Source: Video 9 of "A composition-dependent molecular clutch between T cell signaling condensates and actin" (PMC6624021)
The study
The authors rebuild clusters (condensates) of the T cell signalling protein LAT from purified proteins on a supported lipid bilayer, together with actin filaments and myosin II, and vary the protein composition to ask how condensates and actin affect each other. They also film condensates in Jurkat T cells.

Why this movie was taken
It tests an engineered component. There are no cells here. Phosphorylated LAT (Alexa488, green) is attached to the bilayer; actin filaments (10% rhodamine-labelled, magenta) are held to it by the actin-binding domain of ezrin. Condensates are formed with Sos1 and Grb2Basic, which is Grb2 fused to a doubled basic region of N-WASP; Nck and WASP proteins are absent. Myosin II (100 nM) is added to act on the filaments, in 50 mM KCl and low ATP. Single-panel two-colour TIRF microscopy, 5 s between frames, printed clock 0 to 120 s, field about 52 µm wide, scale bar 10 µm.

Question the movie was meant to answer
How are the actin and the condensates arranged, and how does each change over time with myosin II present?

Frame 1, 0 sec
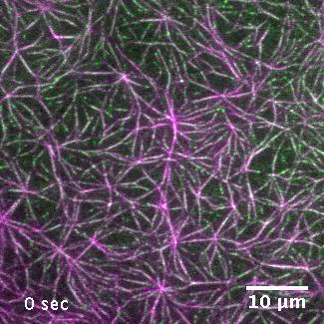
This reconstituted system strips the T cell membrane down to a few parts. Phosphorylated LAT diffuses on a fluid bilayer. Its phosphotyrosines bind the SH2 domain of Grb2 and Sos1 bridges the Grb2 SH3 domains, so multivalent crosslinking gathers LAT into condensates. Actin filaments are held to the same bilayer by the ezrin domain, and myosin II filaments can crosslink and slide them. In T cells, Nck and WASP proteins normally join these condensates, and N-WASP's positively charged basic region can bind actin. Here that region, doubled and fused to Grb2, is the only engineered actin link, so the experiment asks whether it is enough to couple condensates to filaments as myosin reorganizes them.

At clock zero the actin is already a connected network of bundles converging on star-like nodes. Myosin may have begun gathering filaments, but the condensates could have done this themselves: in a companion movie of actin without added myosin, N-WASP-containing condensates draw filaments into similar bundles and nodes. Much of the LAT lies along the filaments, in streaks and rows of small puncta that overlap the actin, as expected if Grb2Basic binds condensates to it. Other LAT puncta sit in actin-poor gaps, so the association is not complete. The nodes and thickest bundles are dominated by actin signal, with LAT relatively more evident along the thinner filaments. A single frame cannot show whether the two move together.

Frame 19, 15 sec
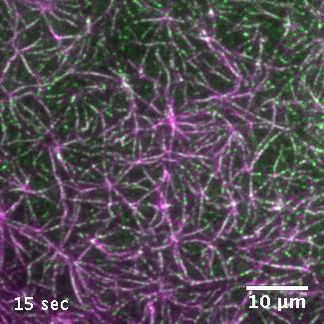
Myosin is now pulling the network apart into separate contracting patches. For the first 5 s the bundles barely move, then by 10 s a few nodes tighten, and by 15 s the change is widespread. The long central cable has broken into shorter segments, the star-like node at the bottom has lost its radial form, and many filaments look shorter or detached. Myosin filaments probably slide bundles towards local foci until weak links slip or filaments buckle and sever, though some filaments could also be lifting out of the TIRF layer.

LAT appears to follow the actin. Several compacting foci, notably in the upper centre and to the right, now carry strong LAT signal over actin where actin dominated before, as expected if Grb2Basic lets moving filaments drag condensates along. The largest central node remains mostly actin, and many LAT puncta still sit in the gaps, so the coupling is partial or not every condensate touches a moving filament.

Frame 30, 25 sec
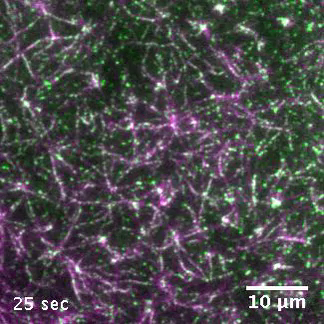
Myosin contraction has passed from breaking the network to compacting its pieces, and 15 to 25 s is when the pattern rearranges fastest. By 20 s most long bundles have split into short segments. By 25 s many of these, especially toward the right and top, have collapsed into dense clumps a micrometre or two across. The clumps form at many separate sites, probably because once connections fail, myosin can only gather the filaments within its local reach.

LAT gathers into these clumps with the actin. Toward the right edge, a star whose arms carried LAT has shrunk into one compact, LAT-rich body. Where actin moves locally, LAT moves in a similar direction over the same 5 s, which strengthens the case that Grb2Basic transmits filament movement to condensates. Crowded condensates may also be fusing.

LAT on the surviving filaments now looks more beaded, and some rows of puncta persist where actin has become faint. Those condensates may have slipped off departing filaments, or may still hold filaments too thin to see. The central node remains mostly actin, so LAT enrichment is uneven.

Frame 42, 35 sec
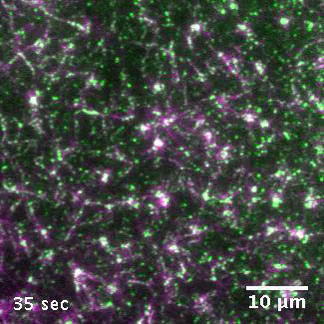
Contraction has now consumed most of the connected network, leaving scattered actin-LAT foci. The central node, the main holdout, breaks into ragged clusters by 30 s, and by 35 s parts of these have tightened into several separate compact spots. Myosin probably pulled it towards several competing foci rather than one centre. The upper-left mesh holds together through 30 s, then loses most of its links by 35 s, so collapse is not synchronous across the bilayer.

The foci formed from the central node carry strong LAT with actin, so its earlier actin dominance did not last. Condensates probably rode in on the shortening filaments and became concentrated, as expected if Grb2Basic keeps its grip under load. Where filament arms have disappeared, LAT rows give way to scattered puncta, and many puncta remain in the gaps. These may be condensates that were released or never attached; their persistence argues that condensates do not need visible filaments to survive.

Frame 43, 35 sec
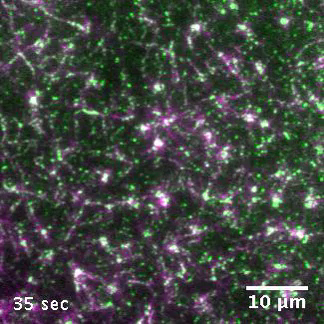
The actin and condensates show no change here, because both frames carry the 35 s clock and match in every filament, focus and LAT punctum. No time has passed between them, so this is not evidence that myosin has stalled or run short of ATP, or that the foci have reached a stable state.

The arrangement at 35 s does show that contraction is unfinished. Beside the compact actin-LAT foci, the lower-left region still has thin filament segments beaded with LAT, some running up to brighter foci, and one focus keeps short actin arms. Myosin could still draw these in, probably with their condensates if Grb2Basic holds, but only later frames can show whether it does.

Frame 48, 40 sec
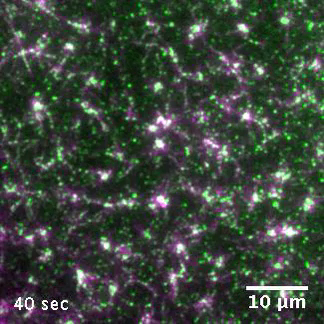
Myosin is now drawing neighbouring actin-LAT foci towards one another as well as tightening each one. In the former central node, one focus moves about 1 µm to join its neighbour in a tight cluster. At lower right, the gap within a pair shrinks from roughly 4.5 to 3 µm, and the moving member becomes brighter in both LAT and actin. Residual filaments, some too faint to see, probably still link these foci. LAT shifts with actin over the same 5 s, which supports Grb2Basic coupling under load.

Coupling is not uniform. One LAT-rich focus to the right separates into a mixed actin-LAT body and a nearly actin-free LAT punctum, perhaps a condensate that lost its grip. Another LAT-rich focus nearby loosens into a beaded strand, so foci can be pulled apart as well as together. Lower-left filament segments fade, and a focus there loses its arms, while some upper-left filaments persist.

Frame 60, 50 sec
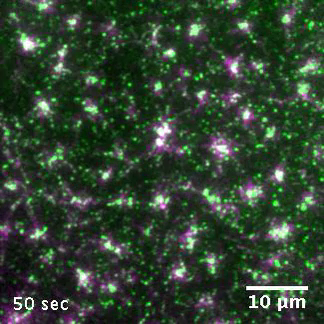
Myosin is finishing off the last large connected patch, so the network is giving way to separate asters. The upper-left mesh, the main late holdout, gathers by 45 s, and by 50 s it has become one bright actin-LAT focus with a few smaller ones beside it. Just right of centre, an actin streak and its LAT-rich neighbour join into an arc with a trailing filament by 45 s, then round up. The lower-right pair has also merged, and the central foci have drawn closer, from about 3.5 to 2 µm.

Several foci now have a LAT-rich core with a ragged actin fringe, probably because inward-sliding filaments carry condensates to the centre while their outer ends still project. Actin signal across the field drops by nearly a fifth in these 10 s, against about 5% in the first 15 s, so steady bleaching alone does not explain it. Filaments are probably also breaking up and leaving the bilayer; at low ATP, myosin filaments fragment and compact membrane-bound actin in another reconstitution [PMC3545444].

The best internal comparison is condensates with little visible actin: the bright punctum near the right-hand foci stays put for 10 s while actin-associated LAT beside it reorganizes. This argues that filament attachment, rather than bulk flow of the bilayer, moves LAT. Some LAT-beaded strands remain below centre and at lower left, so contraction is incomplete.

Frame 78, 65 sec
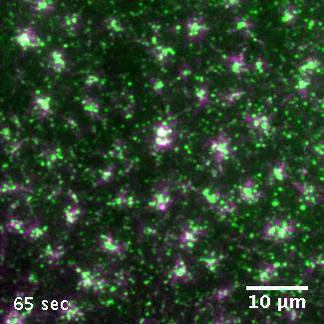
Myosin has slowed to local rearrangements: most actin-LAT asters keep their positions, while the remaining strands and closely spaced foci are still drawn in. At lower left, an actin strand beaded with LAT crumples into a loose patch by 55 s, then tightens by 65 s about 2 µm away, its puncta travelling with the actin. Right of centre, a compact focus stretches into an actin-rich strand towards a LAT-rich neighbour by 55 s, and the two become one loose cluster by 60 s. The arc of filament near the top also shrinks into the focus below it.

Elsewhere, actin fades in many cores, leaving LAT more prominent inside an actin fringe. Actin signal across the field is now under half its starting level, while LAT has lost only about a sixth. The actin loss was fastest during the collapse and is slowing as contraction slows, so filaments have probably shortened or left the bilayer, with rhodamine bleaching at most part of the cause. Some foci now show several separate LAT puncta, which weakens my earlier suggestion of fusion: Grb2Basic can probably gather condensates without making them coalesce promptly. Scattered LAT puncta persist between asters, so capture remains partial.

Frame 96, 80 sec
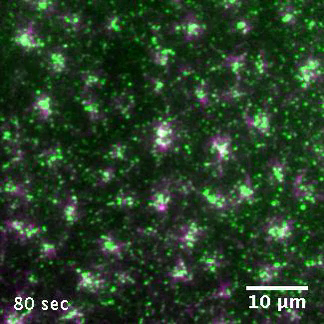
Myosin is mostly holding a settled field of actin-LAT asters, with contraction now limited to neighbours a few micrometres apart. At the right edge, two foci about 3 µm apart join into one cluster by 70 s and then stay together. At lower left, another pair draws together over 70 to 75 s into a continuous patch, and a loose patch just below it tightens around a LAT-rich core. In each case LAT moves with actin, as expected if Grb2Basic keeps its grip. Most other asters stay in place, probably because too few filaments still connect them to transmit force.

Joining does not mean fusion: the merged clusters still contain separate LAT puncta, and the central aster keeps two cores. Several asters now carry actin mainly on one side of the LAT, so local contraction need not mix them evenly. Actin signal continues to weaken in places, with bleaching still a possible cause. LAT puncta between the right-hand asters barely move, so condensates without visible actin are still left behind.

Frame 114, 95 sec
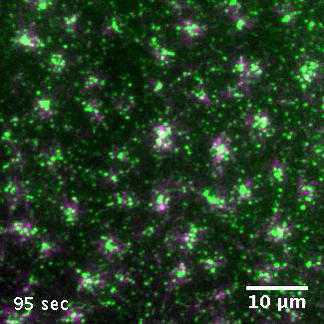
Myosin is still pulling in a few linked neighbours, while most actin-LAT asters hold their places. The clearest case is a pair at upper right, whose separation shrinks steadily from about 4 to 2.3 µm over 15 s as actin becomes visible between them. Their LAT puncta approach along with the actin, as expected if Grb2Basic keeps condensates attached to filaments under tension. At the right edge, a loose actin arc with scattered LAT draws into a compact cluster, and in the lower-right aster the two bright LAT patches tighten into one core.

Just right of the central aster, a star-shaped focus becomes rounder but keeps its faint trailing filament, so myosin is not visibly reeling that actin in; it may lack motors or a firm link to the core. Its LAT remains as distinct puncta with actin concentrated along one flank, so compaction still does not produce full mixing or prompt fusion. LAT puncta without visible actin persist between asters with little net displacement, consistent with filament attachment being needed for gathering.

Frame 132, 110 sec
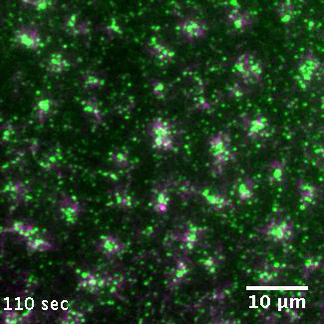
Myosin has largely finished gathering. Most actin-LAT asters hold position, and a few now loosen as others join. At lower left, two foci close from about 4.7 to 3.4 µm and form a continuous patch by 105 s, LAT moving with actin. The upper-right pair stops approaching and becomes a rounded cluster with two separate LAT groups. An actin streak just below it disappears while several LAT puncta stay behind. The cluster above gains no actin signal in the meantime, so those filaments more probably broke up or left the TIRF layer than were drawn in, and some condensates lost or never had a firm hold.

Just right of the central aster, the compact focus elongates slightly after 100 s and its LAT spreads into more distinct puncta, while its trailing actin persists. A small upper-left focus also opens out a little. Weakening tension as ATP runs low, or filament rearrangement, could explain this. Actin dims in some cores (bleaching is possible), yet LAT clusters persist, so they do not need strong local actin signal to survive.

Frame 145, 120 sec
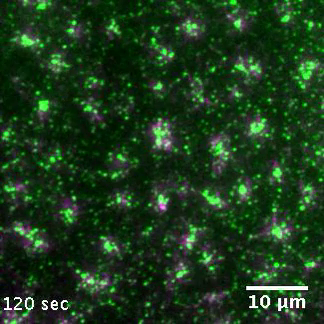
Myosin is moving the system very little, as it has since about 70 s: nearly all actin-LAT asters keep their positions, with only small local adjustments. The clearest late gathering is near the bottom left, where a straggling row of puncta shortens into a denser patch with its actin. Left of the upper-right pair, a loose arc of LAT puncta and faint actin also draws into a shorter cluster by 120 s. Elsewhere force seems too weak or poorly connected: the faint actin arc below the central aster dims without its end foci approaching.

The upper-right cluster keeps its two LAT groups separate while its actin signal hardly changes, and one focus below the centre still has actin beside its LAT. Myosin therefore gathers both components without fully mixing them.

Over two minutes, a filament network became scattered asters with LAT repeatedly moving alongside actin. That supports Grb2Basic as a sufficient link without Nck or WASP proteins. A companion movie gives the comparison: with only the Sos1-level mixture, actin also contracts, but most LAT condensates stay scattered as separate puncta. Coupling here is still partial, as many small puncta remain ungathered.

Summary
Phosphorylated LAT on a fluid bilayer is crosslinked into condensates by Sos1 and Grb2Basic, whose added basic region probably also grips actin. The ezrin domain holds the filaments to the same bilayer, and myosin II slides them. At 0 s, actin formed a connected network of bundles and star-like nodes, with much of the LAT in streaks and puncta along the filaments. From about 10 to 25 s, myosin broke the network into short segments and dense clumps. By 35 s most had become scattered actin-LAT foci, and by 50 s the last large mesh had collapsed, leaving mostly separate asters. From about 70 s the pattern changed little: some asters a few micrometres apart still joined, until about 105 s, while most stayed put, probably because few filaments still linked them. LAT repeatedly moved with actin, but many small puncta were never gathered. Actin signal fell to about 30% of its start and LAT to about 75%. The actin loss was fastest during the collapse, so filaments probably broke up or left the bilayer in addition to any bleaching.

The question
Actin and LAT start largely co-aligned: condensates lie along a filament network at 0 s, with some in the gaps. With myosin present, both collapse into shared foci by 35 to 50 s, and these persist, mostly in place, to 120 s. LAT ends in asters as clustered puncta or cores, often with actin around or beside them. The movie answers the arrangement and timing clearly. The frames at 0, 35 and 50 s show the collapse, and 80 and 120 s show the slow phase. For causation it needs comparison. Between 15 and 30 s, local LAT displacements follow the actin closely (correlation about 0.8); later LAT tends to lag, though dimmer actin makes this less certain. In the companion movie of the Sos1-level mixture, which lacks Nck and WASP proteins and the basic fusion, actin contracts but LAT mostly stays scattered and its local movement follows actin only weakly. Together these support Grb2Basic as a sufficient but incomplete link. This movie itself has no control without myosin.

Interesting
1. LAT puncta crowd together without fully merging, and some asters keep LAT and actin side by side (80 and 120 s; one actin-rich spot below the central aster persists from 50 s). Small-scale overlap of the two falls from 0.91 to 0.62, partly because actin dims. In a companion movie, condensates with N-WASPBasic instead end in compact bodies where LAT and actin overlap almost fully, so composition matters. Weaker grip on actin, or gel-like condensates, could explain the difference. I am confident of the pattern, not the cause. Photobleaching recovery and actin depolymerization after collapse would test it.

2. LAT in streaks at 0 s gives way to discrete puncta, many between foci, by 35 s. Filaments may spread condensates along themselves, which round up when actin leaves; in a companion movie of actin without added myosin, N-WASP condensates do grow from puncta into streaks on filaments. I am moderately sure; small puncta could simply have been hidden among filaments. Faster imaging while severing actin would help.

3. Some asters loosen slightly late: after 100 s the focus right of centre spreads by roughly 10%, while a patch at bottom left is still tightening. Falling ATP might weaken tension. I have low confidence, since filament rearrangement could do the same and the change is small. Adding ATP late, or inhibiting myosin early, while imaging labelled myosin would distinguish these.

